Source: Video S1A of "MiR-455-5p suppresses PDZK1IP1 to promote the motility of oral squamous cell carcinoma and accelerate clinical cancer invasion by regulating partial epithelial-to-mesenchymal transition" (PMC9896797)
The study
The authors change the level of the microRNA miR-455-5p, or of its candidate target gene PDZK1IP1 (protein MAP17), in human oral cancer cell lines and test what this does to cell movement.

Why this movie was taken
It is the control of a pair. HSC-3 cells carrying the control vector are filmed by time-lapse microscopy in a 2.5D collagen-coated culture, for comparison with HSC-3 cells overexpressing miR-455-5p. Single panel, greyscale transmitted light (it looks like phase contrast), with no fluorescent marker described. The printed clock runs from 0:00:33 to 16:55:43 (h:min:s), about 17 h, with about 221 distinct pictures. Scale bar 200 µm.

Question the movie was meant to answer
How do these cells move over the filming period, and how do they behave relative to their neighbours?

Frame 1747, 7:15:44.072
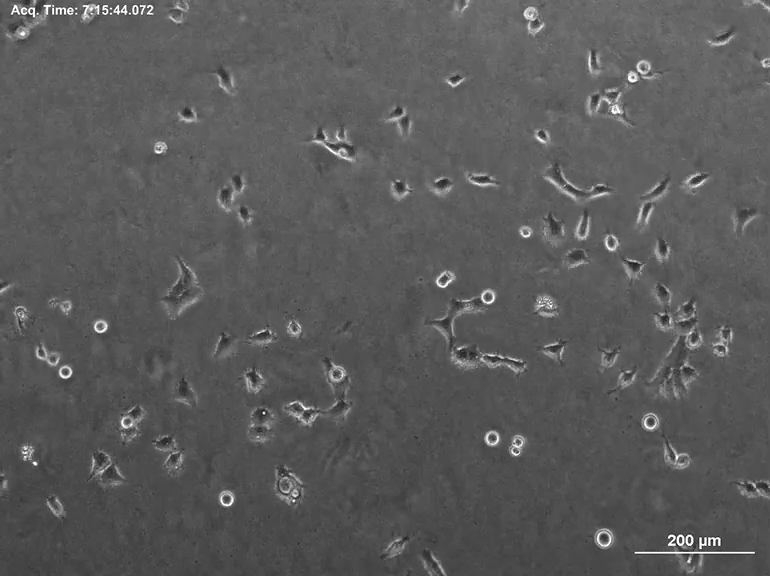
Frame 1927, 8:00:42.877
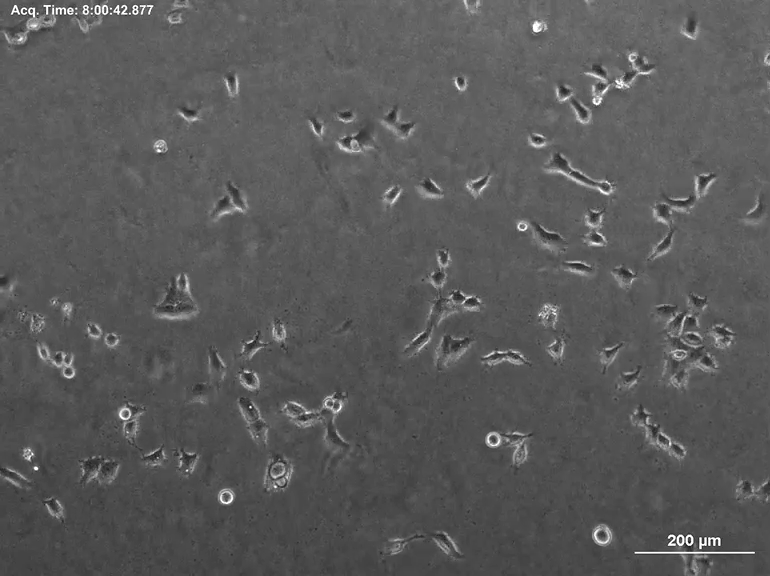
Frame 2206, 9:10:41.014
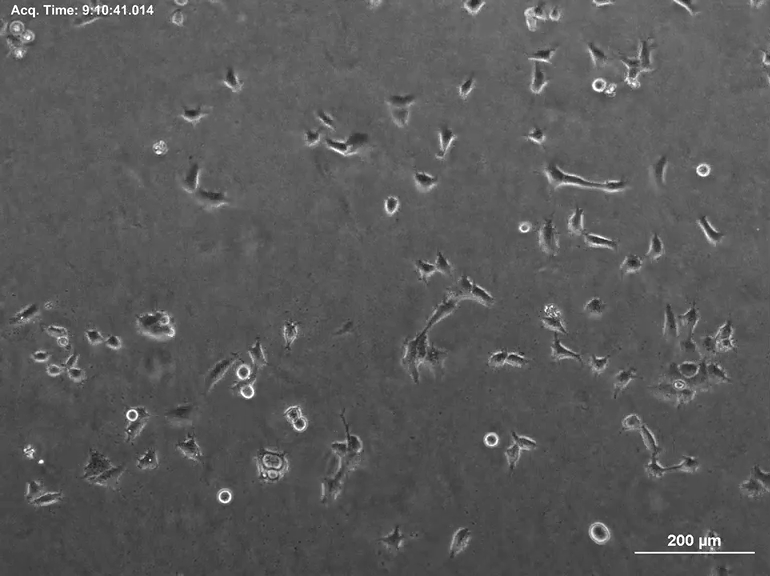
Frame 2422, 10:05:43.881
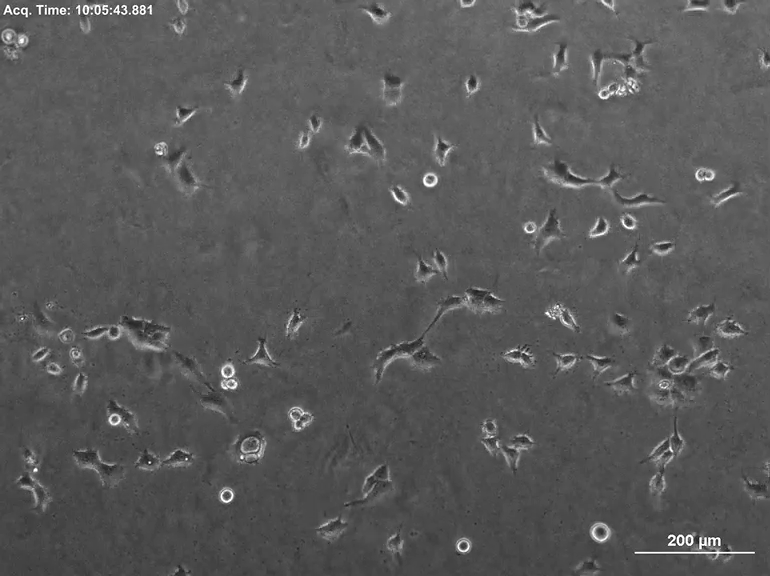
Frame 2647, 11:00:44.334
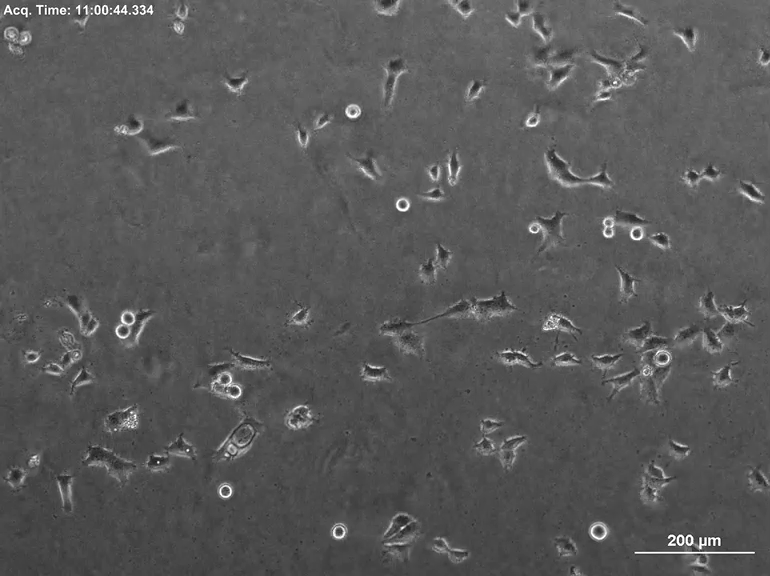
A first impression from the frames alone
Apoptotic-looking debris appears to be captured and carried by living carcinoma cells. Seen: the beaded remnant stays near its site of death for about five hours with living cells repeatedly against it (from 8:10). From about 12:35 the bright granules sit on or inside a star-shaped spread cell (13:00-13:40), then shift with the cells into the elongated column by about 14:00-14:40. The notes record the death but not the fate of the remnant. Established: epithelial and carcinoma cells can act as non-professional phagocytes and clear apoptotic bodies. Inference: this may be efferocytosis, or sticky beads simply riding on a cell's upper surface. If it is uptake, neighbouring tumour cells would be clearing their own dead and travelling with the cargo.

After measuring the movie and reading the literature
Living cancer cells carry their dead neighbours' remains
In two films of oral cancer cells, the beaded remains of four dead cells each stayed joined to living cells for hours, and three were visibly moved along; only one faded as if it had been eaten, and that was not proved.

Uptake cannot be tested in these films: phase contrast gives no depth, and there is no membrane, acid or death marker. The indirect evidence is mostly against it. Of four beaded remnants followed in the two HSC-3 movies, all four were held by living cells for hours and three moved with them, but only one lost its bead signal. The four were picked because they were conspicuous, and two automatic surveys failed, so there is no rate.

In the named event (A) a round cell breaks into beads between 6:24 and 6:29. A spindle cell was already attached more than an hour earlier, so contact does not begin at 8:10. The remnant stays within 33 µm for five hours, then moves 97 µm net by 14:15. It moves in step with the nearest cell after 12 h (r = 0.46), only weakly before (0.24). It becomes a compact body and later a granular patch, but neither its extent nor its area falls steadily. Uptake there is undecided, and I lean against it.

A second remnant in the same movie (B) is the best test of carriage. Alone, it shifts 1.8 µm in three hours. After a cell touches it at about 10:10 it travels 150 µm by 13:02. Drift and passing cells are thereby excluded. When its carrier rounds and divides, the remnant sits outside and is still a distinct ball at 16.9 h.

The companion HSC-3 movie adds two. In C, beads form at about 7:16 beside a spiky cell, spread over it, and fall from 150-250 px to about 30 px by 11.5-13 h. Uptake and digestion is likeliest, but dissolving or loss is not excluded, and this remnant hardly moved. In D, beads form beside an attached cell and are moved upward, staying bright to frame 3998. The SAS movies were only coarsely surveyed and no claim covers them.

Keyword passages of the source paper, Figs 1 and 5 and the video captions concern migration and do not mention remnants. The nearest opened paper, PMC10572403, reports cell-in-cell structures in sectioned HSC3 spheroids. Engulfment of dead cells by tumour and ordinary cells is established. What remains new is narrow: a live sequence in HSC-3 from spontaneous death to hours of carriage, mostly without visible clearance. Apoptosis, the adhesion involved and any benefit to the carrier are untested.

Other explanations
1. Beads stuck to the outside of the cell, no uptake. For: B during carrier division, D, persistence of A. Against: signal loss in C. Likelihood: B 0.9, D 0.85, A 0.65, C 0.1. This is the leading reading for 3 of 4.
2. Cells pass over stationary remnants. Against: B moves 150 µm after contact, A 97 µm. Under 0.03.
3. Drift or frame artefact. Against: step shift at most 0.7 px; B fixed to 1.8 µm over 3 h. Under 0.02.
4. Late beads in A come from another dying cell. Against: no new bead formation seen on the picture sheets. Weakest at 11:55-12:20 when a second cell joins. About 0.05.
5. Beads in C dissolve or detach rather than being taken up. Not excluded without depth. About 0.25.
6. In A and D a living cell was attached before death, so the link may be a sister or an old adhesion, not capture. Lineage untraced. Only B shows capture of a formerly free remnant; in C the cell arrives next to the still round cell shortly before break-up.

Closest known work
Nearest opened: PMC10572403 (keyword passages). Same: HSC3 cells, cell-in-cell structures, including HSC3-only spheroids. Differs: stained sections at fixed times. Left as new: the live sequence from spontaneous death to hours of carriage, and one remnant kept outside through its carrier's division.
PMC4609350 (keyword passages): cell-in-cell events in head and neck cancer tissue, hardly any apoptotic inner cells. Differs: fixed tissue, no carriage.
PMC6695441 (keyword passages): 21 normal cell lines engulf heat-killed cells of the same line, and it cites the same for cancer cells. Differs: added dead cells, normal lines.
PMC9280122 (keyword passages): review of cell-in-cell events in oral carcinoma; describes cannibalised cells as engulfed alive.
Abstract only: PMC9632905 (live imaging of engulfment by senescent tumour cells); PMC7864402 (phagocytosis and cell cycle in normal lines).

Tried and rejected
Against my reading or uninformative: (a) distance from remnant A to the nearest dark cell body was not clearly better than random points (median 25 against 32 px; fraction within 12 px 0.35 against 0.25), because the detector often misses A's carrier, though it worked for B (44 px free, 9 px in contact); joining in A rests on viewing. (b) Co-motion in A is weak before 12 h. (c) A shows no compaction and no steady loss of area. (d) C moved little, so it is not counted as carriage.
Automatic surveys for a rate failed: one gave far too many hits; a stricter one found only A in the main movie, missing B, then crashed before MOESM3. No denominator is claimed.
First tracker slid to the carrier; replaced. The B tracker swaps with the rounded carrier at about 13.6-14.3 h, so B distances stop at 13.03 h. A static-cell control crashed; B before contact replaced it. D was viewed, not tracked.

